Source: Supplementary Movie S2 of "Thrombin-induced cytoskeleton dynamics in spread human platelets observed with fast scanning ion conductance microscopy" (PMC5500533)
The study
The authors use fast scanning ion conductance microscopy (SICM), a non-contact scanning probe method, to image the surface topography of living human platelets from healthy volunteers. They test how activating agonists and cytoskeleton inhibitors affect the morphology of platelets that have already spread on a surface.

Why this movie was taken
It separates any effect of thrombin from the spreading process itself. One platelet, not stimulated beforehand, was left to adhere and spread for 30 min on a culture dish; then 0.5 U/mL thrombin was added at t = 0. Single panel, no fluorescent marker: colour is height, from dark (low) through brown to white (high), colour bar 0 to 1.0 µm; the blue area around the platelet is the substrate. The printed clock runs from -8 min to 49 min; the label "+Thrombin" marks the time with thrombin. By our estimate, frames are about 17 s apart (200 frames), matching the 17 s per 10 × 10 µm image given in the methods. Scale bar 2 µm.

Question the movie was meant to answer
Does the outline or surface height of an already spread platelet change over time before and after thrombin is added, and if so, where, when and how?

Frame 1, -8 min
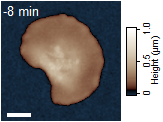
This is a single human platelet, an anucleate cell fragment that has flattened itself onto the dish. In platelets generally, adhesion through integrins such as αIIbβ3 triggers Arp2/3-driven actin assembly, which pushes out a thin lamellipodial sheet, while actomyosin and the microtubule system gather granules and other organelles toward the centre. Thrombin normally cleaves PAR1 and PAR4, raising calcium and activating RhoA and myosin II, which drives granule secretion, integrin activation and contraction. Because this platelet has already spread without added agonist, the experiment asks whether that signal can still remodel a cytoskeleton that adhesion has already reorganised.

Before thrombin, the platelet is flattened, about 7 to 8 µm across and covering about 37 µm², with a broad sheet roughly 0.25 µm high and a smooth margin free of filopodia. Its centre rises to about 0.5–0.6 µm and is lumpy, probably because granules and other organelles lift the membrane, though topography alone cannot identify them. The body lies against a concave edge, while the sheet fans out around the opposite, convex side; spreading was therefore asymmetric, perhaps because adhesion failed or the edge retracted at the notch. A single frame cannot tell whether the margin is still or constantly moving, so the minutes before thrombin serve as the baseline.

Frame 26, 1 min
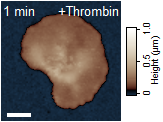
The platelet is still spreading slowly on its own, and in the first minute of thrombin it spreads slightly faster instead of contracting. Before addition its footprint grows steadily from about 37 to 39 µm², roughly 0.3 µm²/min, as the convex margin advances by about 0.2–0.3 µm with small bulges forming and smoothing out, while the concave notch barely moves. This suggests residual actin-driven protrusion on the convex side and a margin held in place at the notch, perhaps by contractile actin bundles. With thrombin the same side keeps advancing and the footprint reaches about 40 µm² in a minute, nearly three times the baseline rate.

Meanwhile the central body flattens from about 0.6 to 0.5 µm, mostly by -5 min, and its lumps rearrange into a broad, uneven mound. Cytoplasm or organelles may be redistributing as the sheet extends, though topography cannot show which. A patch of sheet on the convex side also thins to about 0.15 µm, but this began before addition and deepens without a break across it.

The slight scalloping at 0–1 min resembles earlier edge irregularities. PAR signalling normally starts within seconds, so the faster spreading may be an early response through integrin activation or actin assembly, but it is small and could reflect the addition itself.

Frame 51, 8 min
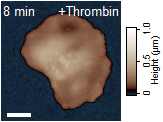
The platelet stays spread, at its largest footprint of about 41 µm², but now reworks its edge in repeated local cycles of protrusion and retraction. The area exchanged at its margin per scan is about twice the baseline. At 2 min, one stretch of margin thickens into a raised rim that slides about 2 µm along the edge; by 3 min it has pulled back into a jagged indentation with a lump behind it, and by 4 min it has refilled while the lump moves inward and fades. This probably reflects a lamellipodium losing adhesion, folding or retracting into a ruffle, then regrowing through actin assembly. A narrow cleft opens in the lower margin at 5 min and closes by 6 min, and elsewhere corners form and shift, sometimes with thickened rims. The concavity becomes shallower, mainly as its flanking bulges shrink, so the margin there can move too.

The central mound broadens toward one lobe. A new thin patch opens inside the convex margin at about 6 min and sinks to roughly 0.1 µm by 8 min, while the older patch partly fills; cytoplasm or cortical actin is probably being redistributed.

PAR-driven RhoA–myosin activity could contribute, but one platelet cannot separate this from ongoing spontaneous remodelling. Retraction remains local and is balanced by protrusion.

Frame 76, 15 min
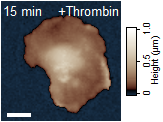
The platelet now draws its thick material inward while its thin sheet keeps ruffling, so centre and periphery become more distinct. From about 9 min the broad mound withdraws from the lobe it had entered and becomes compact, rising from about 0.5 to 0.65–0.7 µm as that lobe thins to sheet height. Its fine lumps blur into a smoother dome. This probably reflects actomyosin pulling organelles and cytoplasm centrally, as thrombin–RhoA signalling would favour; granule secretion could also smooth the surface, but height cannot show it.

The convex margin repeats its cycle: a raised rim appears at 9 min and fades during 10. At 11–12 min another rim slides about 3 µm along the upper-right margin, a hooked cleft opens beside it, and it becomes a ridge behind the edge at 13, then fades. By 15 min a new rim has moved along the right margin to a sharp corner. Probably the lamellipodium folds back and regrows, and its ruffles can already travel sideways. The notch nearly fills at 14 min, then reopens within about a minute.

The thin patch fills by 10 min, and another forms about 1 µm away by 15. The footprint slips only from about 41 to 39.5 µm², so there is no general contraction yet.

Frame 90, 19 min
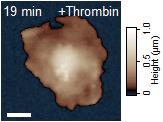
The platelet now fills its original concavity and opens its margin elsewhere, so the site of weak spreading is not permanent. The sheet fills the old notch by 17 min and leaves a nearly straight edge, the longest filling so far. From 18 min the upper margin opens a notch that by 19 min is a deep, hooked gap beside the thin patch that had persisted since 15 min; a poorly supported, thin lamellipodium may have lost adhesion or torn there.

A ruffle travels around the edge. The rim on the right-hand margin at 15 min rounds the lower-right corner, passes the foot and reaches the lower-left edge by 17 min, about 7 µm in two minutes. A second rim starts at the upper-right corner at 18 min and moves about 3 µm down the right margin before fading. Probably adhesion loss and actin assembly spread from one stretch of margin to the next. At 18 min, a lump about 0.6 µm high stands just behind the foot's margin; by 19 min, smaller lumps link this region to the mound. This fits folded sheet being carried inward by actin flow.

The mound narrows and reaches about 0.7–0.8 µm, extending the central gathering, probably through actomyosin, while the footprint holds near 39 µm².

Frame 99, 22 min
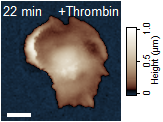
The platelet now suddenly gives up spread area and sends a ruffle sideways around its margin. Its footprint falls from about 39 to 36 µm² within about a minute at 20–21 min, the first abrupt loss, mainly as the left and lower-left sheet withdraws. At 19–20 min, a low rim passes from the upper-left corner down the left lobe, leaving a faint inward ridge that fades, and a cleft opens at the lower-left edge. By 21 min, a taller rim rises along that edge and runs back the other way, about 4 µm in roughly a minute. It ends as a crescent about 0.9 µm high around the left lobe, taller than the central mound, while the edge behind it drops. Probably adhesion loss and actin assembly spread along the margin, folding the sheet upward and back; the steep inner face fits a fold.

The lower-left edge is concave again. The right and lower margins break into points, perhaps adhesions holding as sheet retracts between them, and the lower lobe narrows. The hooked gap shrinks to a notch, and the right-hand thin patch deepens. The mound broadens slightly, so central gathering pauses. No comparable travelling crest was recorded before thrombin, but its delay leaves causation open.

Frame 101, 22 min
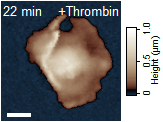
The platelet now carries the crescent inward as a travelling fold. In roughly half a minute, the crest moves about 1.5 µm from the left lobe's edge toward the mound, mostly in the first half, and drops from about 0.9 to 0.7 µm, while the outer margin hardly moves. The lobe left outside it slopes up from about 0.2 µm near the edge to 0.45 µm before a steep inner step, so sheet probably folded back over sheet, although a thick new lamellipodium or an inward actin wave would look similar. Actin flow could drive the fold at this speed, about 3 µm/min; in other spreading cells lamellipodial flow runs at 0.5–7 µm/min (PMC2535565).

The ridge's lower end now follows the lower-left edge, which pushes outward and straightens, so the concavity's return was brief. The lower and right-hand points merge into broader lobes, suggesting actin-driven protrusion between former anchors. The hooked gap deepens and rounds while a narrow arm leans across its mouth, so retraction and protrusion coexist within about 1 µm. The central mound stays put, and the footprint holds near 36 µm² after its drop.

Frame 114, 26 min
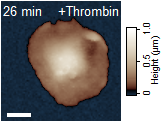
The platelet now absorbs its travelling fold into the centre and refills its gapped margin, ending rounder, although it covers about 37 µm², a tenth less than at its widest. By 23 min the fold's lower part reaches the mound, whose adjoining flank then rises to about 0.9–1.0 µm at 24 min before settling to roughly 0.8 µm. This supports inward carriage of folded sheet by actin flow, although myosin-driven gathering could also lift the mound. The fold's upper part lingers as a fading ridge.

The narrow arm bridges the hooked gap, briefly enclosing bare substrate, and protrusion then fills it. A raised rim forms at that edge and about half a minute later a lump lies some 1.3 µm inward, beside the thin patch, as if the fold cycle repeats. A notch reopens nearby, widens by 25 min and almost refills by 26.

The ragged lower and right margins smooth as sheet refills between points, probably through renewed actin assembly. The lower-left concavity returns, then fills, while another rim rises beside the persistent thin patch. Retraction in this interval remains local and reversible.

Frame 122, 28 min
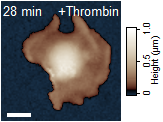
The platelet loses its rounded outline within about two minutes, because its margin now retracts between points that seem to hold. The margin first scallops all round at 27 min. One scallop then opens into a gap about 1.3 µm wide and deep between two arms, probably sheet held by adhesions while its neighbour detached. The lower-left edge withdraws last, by roughly 1 µm, almost to the mound, leaving a foot-like lobe below while the left lobe advances about 0.4 µm. The earlier healing was therefore only a pause.

The raised rim seen at 26 min moves inward as lumps and the thin patch beside it fills, which supports folded sheet being carried centrally. A new rim rises at the lower right and climbs the right margin about 4–5 µm in roughly a minute, then becomes a fading inward ridge beside the upper arm, so travelling ruffles recur and this one runs opposite to those seen here at 15–18 min.

The mound becomes smoother and steeper-sided, near 0.85 µm, as actomyosin contraction would favour. Wide sheet persists on the right, so the platelet has not rounded up.

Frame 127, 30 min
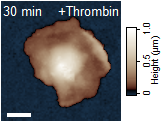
The platelet now rebuilds sheet where it had just withdrawn and ends rounder, but on a slightly smaller footprint, down from about 36 to 35 µm². The near-bare lower-left edge thickens first: its bright lumps grow within one scan into a rim about 0.8–0.9 µm high that merges with the mound and runs down the foot. New, thinner sheet then advances about 1 µm beyond it. The rim's lower part crosses the foot inward, sharp-fronted, and reaches the mound's flank within about a minute. This supports retracting sheet folding up and being carried inward, probably by actin flow, while new actin assembly restores the edge; myosin pulling could contribute.

The gap fills progressively as its left arm shrinks into the advancing sheet, leaving a small pit that becomes a shallow thin patch. Its right arm broadens, then raises a rim that travels about 2–3 µm down the right margin in roughly half a minute. The previous ruffle had climbed this same margin, so the direction has reversed within about a minute.

The mound's summit reaches about 0.95–1.0 µm, so central gathering continues.

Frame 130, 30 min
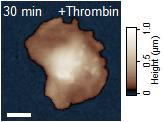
The platelet now breaks up its right-hand ruffle and carries the pieces inward, while margin lost on one side is rebuilt beside it. Within one scan the rim's upper part leaves the edge and advances about 1 µm as a steep-fronted fold. It then fragments into lumps, some merging with the mound and one remaining outside it. The rim's lower end continues about 1.5 µm around the lower-right margin before fading, so one ruffle travels both sideways and inward. This fits folded sheet being carried by actin flow, with myosin perhaps pulling it in.

The mound broadens toward these lumps while its summit eases to about 0.8 µm, so incoming material widens rather than raises it.

The newly rebuilt lower-left sheet withdraws again almost to the mound. The foot below first narrows to a point, then widens by about 1 µm, so the concavity shifts along the edge. Small gaps also open along the upper and right margins, probably between surviving adhesions. The footprint holds near 35 µm².

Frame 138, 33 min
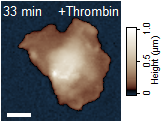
The platelet again turns ragged edge into sheet and sends ruffles inward, and a ruffle again climbs the right side. The right margin's teeth fill by 31 min while the lumps behind them blend into the surrounding sheet. A rim then rises at a right-hand point, spreads toward the upper arm and becomes a ridge about 0.5–0.7 µm inside newly advanced sheet. By 33 min only lumps remain there, and the arm, first stretched into a spike, broadens into a lobe with a raised edge. Right-hand ruffles have now run up at 27–28 min, down at 29–30 and up again, so these probably follow local actin assembly and adhesion loss rather than a fixed rotation.

The foot's left side withdraws, raising a rim that breaks into lumps heading inward. Soon the mound's near flank peaks at about 0.95 µm, consistent with delivery of folded sheet, though myosin contraction could add height. The foot's tip ends about 1.5 µm farther right. The upper gap closes briefly, then reopens wider, while the left lobe advances to a point. The footprint stays near 35 µm².

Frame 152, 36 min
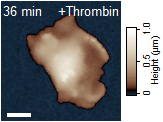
The platelet repeats the large left-lobe fold first seen at 22 min, making it a recurring event. At 35 min, a low rim and small lumps line the left and lower-left margins. In under a minute they grow into a crescent about 0.9–1.0 µm high, whose steep inner face then moves about 1–1.5 µm inward. By the end, the crescent has become a broad plateau, about 0.45–0.5 µm high, joined to the mound. This fits folded sheet being carried inward by actin flow and flattening as it spreads, although an inward actin wave remains possible.

Elsewhere, sheet repeatedly fills and withdraws. At 34 min, retraction leaves the upper arm as a spike and a raised lobe projecting on the right; by 35 min, much of the intervening sheet has returned. A low rim then moves from the right-hand tip round the lower-right corner toward the foot. The upper gap later reopens and fills again, while new rims rise along the right margin as a notch opens between its lobes. The mound's sharp peak merges into a smoother summit near 0.85 µm.

As the fold moves in, the footprint falls from about 35.5 to 33.5 µm², so sheet is now withdrawn faster than it is replaced. Thrombin may promote this cycling and loss, but the platelet has not rounded up.

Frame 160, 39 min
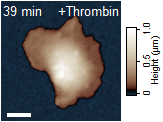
The platelet now sweeps a large fold down its right side and adds it to the centre, ending as one smooth dome ringed by a narrower thin sheet. The rim present at 36 min lengthens down the right margin as the notch fills, then widens within a minute into a plateau about 0.6–0.7 µm high. Its steep inner face closes over the thin patch from above, while its lower end travels round toward the foot before breaking into lumps. By 38 min these have merged with the mound, which broadens rightward and then peaks near 1.0 µm. This fits folded sheet carried inward by actin flow, with myosin perhaps compacting it.

On the upper left, new sheet fills the gap beside the arm, and a smaller ridge shifts toward the left lobe and fades. The two ruffles thus run in opposite senses around the edge, supporting local control. The earlier left plateau sinks to sheet height as its lobe advances, while the lower-right sheet withdraws by nearly 1 µm and the lower-left concavity returns.

The footprint drops from about 33.5 to 31 µm² by 38 min, then recovers only to 32. With the loss begun at 36 min, this is the largest retreat so far, and it coincides with thickening of the centre, as if sheet were exchanged for height. The platelet has partly contracted without rounding up and is without tall rims for now.

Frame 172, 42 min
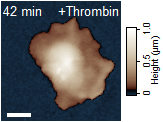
The platelet's pause ends as it folds its left lobe again and sends a ruffle around its right side. At 40 min a low rim on the left lobe's lower edge grows within about half a minute into a crescent 0.9–1.0 µm high, while the lower-left concavity fills. By 41 min the crescent has joined the mound, which briefly widens toward it and then becomes compact. Following those at 22 and 35–36 min, this fold recurs at uneven intervals, suggesting local thresholds of adhesion or tension rather than a fixed rhythm. Actin flow probably carries the folded sheet inward, with myosin helping compaction.

Meanwhile, a rim beside the upper arm travels about 6 µm down the right margin to the lower-right corner in under two minutes, then settles into a broad ridge. Probably adhesion loss and actin assembly spread from neighbour to neighbour. Sheet pushes out about 0.9 µm as a right-hand point and fills beside the arm, while the left lobe withdraws about 0.5 µm. The platelet remains spread.

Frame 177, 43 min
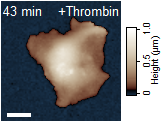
The platelet folds the upper part of its right side inward almost as soon as it has extended it. Sheet first fills the concavity between the upper arm and the right-hand point, raising a rim about 0.4 µm high. This rim leaves the edge and moves about 1.3 µm inward in roughly half a minute while thin sheet grows outside it, then broadens into the mound's shoulder. Inward actin flow behind a margin still assembling actin would explain both movements, though an actin wave under unfolded membrane is possible.

The protruding region then shifts. The narrow cleft beside the arm closes, and a corner advances about 1.3 µm, ending with a new rim about 0.5 µm high. Sheet on the arm's other side withdraws by nearly 1 µm, perhaps because adhesion, tension or membrane is redistributed between neighbours. The lower-right ridge fades, while a brief concavity beneath the left lobe fills again. The mound broadens as its summit eases to about 0.85 µm, and the footprint stays near 33 µm².

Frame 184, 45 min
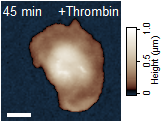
The platelet again sweeps a ruffle down its right side and adds it to the centre, ending as a broad mound ringed by mostly smooth, thin sheet. The upper-right rim rises to about 0.7–0.75 µm as sheet fills the right-hand concavity, and its crest travels about 4 µm along the margin in under a minute. It then stops near the lower right, moves about 1 µm inward as sheet remains outside it, and breaks into lumps that become the mound's right shoulder. This again fits a lateral wave of adhesion loss and actin assembly, followed by actin flow carrying folded sheet inward; the summit stays near 0.85 µm, so the delivery mainly widens the mound.

A second rim briefly rises on the lower-left edge and merges with the mound, showing that ruffles can form on both sides at once. The foot first narrows to a tip, then within one scan widens by about 2 µm with a low new rim, probably through rapid lamellipodial assembly. Sheet also fills most of the gap left of the upper arm. The footprint stays near 33 µm², well below its widest.

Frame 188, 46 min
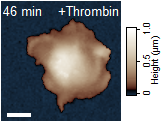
The platelet now sends a ruffle up its right side, the reverse of the previous sweep, so the same margin can carry ruffles either way. The low rim on the newly widened foot swings into the lower-right corner, then climbs the right margin, covering about 5–6 µm in just over a minute. As it passes, a concavity above it fills with sheet, and it ends as a patch about 0.55 µm high at the upper-right point. Local actin assembly and adhesion loss, spreading to whichever neighbour is ready, would explain this better than a fixed rotation.

The ridge's trailing part moves inward, leaving thin sheet outside it, and becomes the mound's lower-right shoulder, again consistent with actin flow carrying folded sheet. The foot withdraws by about 1 µm except for a narrow spike, probably held by a surviving adhesion. A notch opens behind the ruffle and the upper-left margin scallops, while new sheet bulges from the lower-left edge. The summit's lumps blend together near 0.85 µm, and the footprint stays near 33 µm².

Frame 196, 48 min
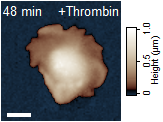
The platelet now reverses its ruffle, sending it back down the margin it had just climbed. From the upper-right point, the raised patch shifts down the right side, rounds the lower-right corner and reaches the foot as a rim about 0.6 µm high, covering roughly 7 µm in about two minutes. A reversal this quick argues again for local adhesion loss and actin assembly that can spread either way.

Its upper part joins the mound as a shoulder while thin sheet remains outside it. At the foot, the rim first encloses a low patch, which then fills to a plateau about 0.5 µm high, continuous with the mound. Actin flow probably carries the folded sheet in, with myosin perhaps helping.

The foot's spike withdraws by 47 min, so whatever anchored it lasted only about a minute, and a broad lobe replaces it. The lower-left concavity fills, reopens and fills again. Sheet also fills beside the upper arm, smoothing the outline briefly before the upper and right margins scallop. The summit reaches about 0.9–0.95 µm while the footprint slips from about 33 to 31 µm².

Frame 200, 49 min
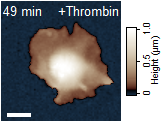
The platelet absorbs its foot plateau into the centre and ends the movie flattened but smaller, with its margin still cycling. Within about half a minute the plateau breaks into lumps beside the mound and leaves thin sheet behind, while the mound compacts and its summit reaches about 1.0 µm, the top of the height scale. This again fits folded sheet carried in by actin flow, with myosin helping compaction.

On the upper left, the rim becomes an inward ridge and fades as a spike extends outside it, then is lost as sheet fills beside it. The lower-left edge first fills, then withdraws about 1 µm, nearly to the mound, and refills by the next scan, so adhesion there is probably brief. The right-hand bulge sharpens into a raised point.

Compared with the moment thrombin was added, the footprint has shrunk by about a fifth, from 39 to 31 µm², the centre has doubled in height to a smooth dome, and the margin exchanges four to five times more area per scan. This is a partial contraction, with sheet exchanged for central height, and not rounding up. Thrombin signalling could explain it, but one platelet without an untreated control cannot establish it.

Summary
A spread platelet balances actin assembly and integrin adhesion, which extend thin sheet, against retrograde actin flow and myosin pulling, which draw material inward; these mechanisms are inferred, since the movie records only height. Before thrombin (-8 to 0 min), the platelet was smooth-edged and still spreading slowly (about 37 to 39 µm²), with a lumpy centre that settled from 0.6 to 0.5 µm. Spreading quickened for about two minutes after addition, then stopped near 41 µm². From 2 min its margin began local cycles of raised rim, retraction and regrowth. From about 9 min the centre compacted and rose, reaching 0.7–0.8 µm by 19 min and about 1.0 µm intermittently from 24 min and at the end. A rim travelled around the right and lower edge at 14–17 min; from 21 min taller rims, up to 0.9–1.0 µm, ran along the edge and moved inward, many merging with the mound. The left lobe folded at 22, 35–36 and 40–41 min. Right-side ruffles ran up at 27–28, down at 29–30, up at 31–33, down at 36–38, 40–42 and 43–45, up at 45–46 and down by 48 min. The footprint shrank in steps at about 20–21, 28–30 and 35–38 min to about 31 µm². The platelet thus partly contracted but never rounded up.

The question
Yes, both outline and height change, but the movie only partly answers whether thrombin causes this. Before addition, the convex margin creeps out by 0.2–0.3 µm and the centre flattens slightly. Afterwards, the margin exchanges progressively more area per scan, about double by 2–8 min and four to five times the baseline from 20 min; the outline becomes jagged and the footprint falls by about a fifth (39 to 31 µm²). Edges change all round, most strongly at the left lobe, right margin and lower-left concavity. Height gains concentrate centrally, where the summit doubles and the area above 0.5 µm grows from almost none to about 7 µm² (49 min frame); thin sheet stays near 0.2 µm, so material is mainly moved inward. In the study's Movie S1, an unstimulated platelet spreads, then stays smooth-edged for the rest of its 30 min, with about a quarter of the edge motion of one stimulated beforehand, which favours a thrombin effect. The slow onset, short baseline, and single platelet without a vehicle or time-matched control still leave spontaneous drift or scanning effects possible.

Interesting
First, ruffles travel along the margin at about 3–5 µm/min in either direction, reversing on the right side at 28–29 and 45–48 min. Lateral waves occur in other spreading cells, and excitable actin dynamics has been proposed for them (PMC3914813). I am confident of the reversals, less of the mechanism. In Movies S4 and S5, on other thrombin-stimulated platelets, cytochalasin D nearly froze the outline (about a quarter of its earlier motion), while raised rims still formed under blebbistatin and a ROCK inhibitor. Actin assembly therefore seems essential and myosin II less so. LifeAct and integrin imaging during waves could test it.

Second, crests leave the edge and merge with the mound, which often then widens or rises, suggesting that folded sheet is recycled centrally. I am moderately sure of inward transport but unsure of folding, because actin waves or thick lamellipodia would look similar. Membrane dye with actin imaging, or electron microscopy of fixed crests, could separate these.

Third, area is lost in steps, and two of the three coincide with large left-lobe folds, so each fold may remove sheet that is not fully replaced. The steps are clear, the link a guess from one platelet. Traction force or interference reflection microscopy across many platelets, with vehicle controls, could test it.

